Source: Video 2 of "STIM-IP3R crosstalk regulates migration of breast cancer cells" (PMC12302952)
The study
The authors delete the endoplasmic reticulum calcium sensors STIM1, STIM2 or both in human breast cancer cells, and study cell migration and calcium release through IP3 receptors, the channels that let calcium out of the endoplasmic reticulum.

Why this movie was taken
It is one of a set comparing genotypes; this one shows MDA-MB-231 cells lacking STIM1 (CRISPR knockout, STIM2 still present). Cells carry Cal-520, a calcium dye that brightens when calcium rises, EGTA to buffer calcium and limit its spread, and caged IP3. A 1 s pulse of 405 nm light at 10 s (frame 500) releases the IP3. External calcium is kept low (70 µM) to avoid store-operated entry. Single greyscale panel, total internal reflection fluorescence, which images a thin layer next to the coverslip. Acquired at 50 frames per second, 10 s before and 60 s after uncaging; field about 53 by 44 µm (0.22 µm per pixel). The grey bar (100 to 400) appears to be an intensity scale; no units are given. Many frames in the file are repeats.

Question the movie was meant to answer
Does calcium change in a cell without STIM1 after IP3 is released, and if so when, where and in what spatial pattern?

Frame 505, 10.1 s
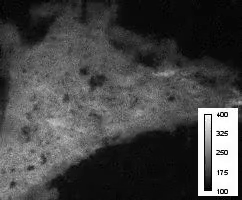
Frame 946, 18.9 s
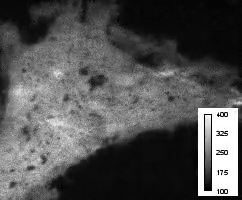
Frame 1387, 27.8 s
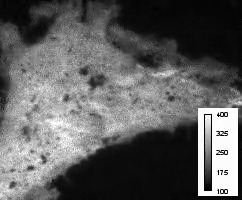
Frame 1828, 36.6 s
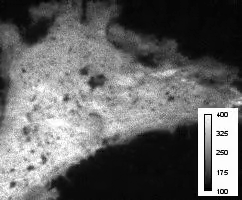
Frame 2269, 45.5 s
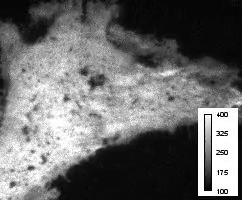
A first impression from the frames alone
One small region dominates release: first to fire, largest, and last to fall silent. The possible first puff at 10.1 s, the clear one at 10.4 s and the last detected burst at 53.8 s all come from this region. It flashes some thirty times, up to 5 to 6 µm wide and about 3.5 times rest, while other foci are smaller and stop earlier. A site that is both easiest to trigger and slowest to tire is not explained by IP3, which should appear throughout the illuminated cell. Inference: the base of the extension may hold closely packed, immobile receptor clusters, a richer or better refilled store, or a junction with the plasma membrane. Its place at the root of a cell extension could matter for migration, the wider subject of the study.

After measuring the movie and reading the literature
One patch's calcium flashes dwarf the others
In one STIM1-lacking breast cancer cell, a patch about 5 µm across gives calcium flashes several times larger than other spots, but the movie does not show that it fires first, is more easily triggered, or is the last to stop.

This concerns one patch in one cell. The tests that would establish its cause, or that it is easy to trigger or slow to tire, could not be run: no receptor or store marker, no second uncaging, no unclipped full-rate data.

After caged IP3 is released in this STIM1-lacking cell, puffs appear at dozens of fixed sites while the whole cell slowly brightens. A patch about 5 µm across stands out. It gave 37 large flashes, up to at least 3.4 times rest with the display clipped. In fixed regions before heavy clipping, its two main foci average 1.58 and 1.25 dF/F0 over their eight largest peaks, against 0.45 at the best distant site and 0.21 at the median site. The reader was right that it is largest. It is more than one site: two foci 3.5 µm apart coincide only as often as chance at 120 ms sampling.

First is not established. The 10.1 s signal is weak and falls in a cell-wide step, and the first clear flash at 10.46 s shares its frame with a puff elsewhere. Whether the patch fires more often is unresolved. Detected events per site are similar (18 and 19 against 14 to 23), but small flashes are under-detected there, and a fixed threshold gives 33 and 26 crossings against at most 11 at distant sites, a count inflated by spill and flash size.

Last is also unsettled. The final visible flash, 53.78 s, is at the patch. Yet ordinary-to-moderate puffs added at 50 to 60 s were found in 0 to 72% of trials at seven other sites and in 100% at the patch, because the display saturates. Two of those sites would still have shown hot-sized puffs. Before clipping, timing is the same at the patch and far away (KS p 0.91).

Ordinary resting signal and slow rise argue against uneven illumination; depth is unmeasured. Published work already explains why uniform IP3 acts at few places: only some immobile clusters are licensed (PMC8302619), and puffs recur at fixed, heterogeneous sites (PMC5702060). Larger clusters do not give larger puffs (PMC9971896), so dense packing is a weak guess. The waning of puffs while diffuse calcium climbs is the source paper's result (Fig 5D, E).

Large sites appear in 2 of 5 other movies; first, largest and last together in 0 of 5. The link to extensions and migration is untested. The source paper plots amplitudes and traces but, in what I read, not unequal sites.

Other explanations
1. Easy-to-trigger site (about 20%). For: first-event ranks 2 and 4 of 36; 33 and 26 crossings at a fixed threshold against at most 11 at distant sites. Against: equal detector counts, first clear flash tied with another site, spill and amplitude bias in the fixed-threshold counts.

2. Slow-to-tire site (about 10%). For: last visible flash is at the patch; rho amplitude-last 0.42; two other sites had headroom for hot-sized puffs late and showed none, though those sites never made puffs that large. Against: equal timing before clipping; poor late detection of ordinary puffs elsewhere.

3. Geometry or depth (about 15% as main cause). For: wide halo, depth not measured. Against: ordinary F0 and slow rise; some flashes only 2.4-2.6 µm wide at 0.8-1.7 dF/F0.

4. Patch triggers or drives the cell. For: far events 0.06-0.5 s after a hot flash 5.53 vs 4.78±0.38 (about 2 SD, one of five windows). Against: preceding window is also slightly raised (5.09 vs 4.74±0.39), the 0.5-1 s window is not (5.06 vs 5.44). The patch's phasic signal is about 0.4% of the integrated rise (clipped, sampled).

5. ER-plasma membrane junction, refilled store, migration role: untested. The patch centre is about 7 µm from the nearest edge, deeper than 71% of the cell.

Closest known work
Nearest, opened: PMC5702060. Caged IP3 and agonist evoke repeated puffs at the same immobile sites; puffs are heterogeneous. Same: fixed, unequal puffs. Left as new: only the size of the contrast in one breast cancer cell; the passages read describe no single dominant site.

PMC8302619 (opened): puffs occur at few immobile IP3R clusters, licensed by KRAP tethering, although IP3 is uniform. This answers the "IP3 should appear throughout" puzzle. Differs: HeLa; no extension-base claim.

PMC7253181 (opened): puffs flurry in the rising phase and stop before the global peak. Same time course; HEK cells.

PMC9971896 (opened): larger clusters do not give larger mean puffs, so dense packing is a weak explanation; but higher receptor expression gave more frequent puffs. Also warns that FLIKA merges crowded puffs.

PMC4785603 (opened): IP3Rs gather at the leading edge of migrating pancreatic cancer cells; receptor localisation, not puffs.

PMC9996433 (abstract only): average puff about 0.5 dF/F0.

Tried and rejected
First detector: 136 pre-uncaging events, mostly compression noise and split halos; replaced (3 pre-uncaging). Low wide entries near the patch in a check are halos, hence the > 0.45 core count.
My earlier claim "louder, not more frequent" is withdrawn: the injection test and the fixed-threshold count leave it open. My earlier KS test (p 0.64) covered clipped times; redone before clipping.
L-R coupling: chance. Hot flashes triggering far sites: not convincing. Part of a check failed after the L and R widths; redone in a check.

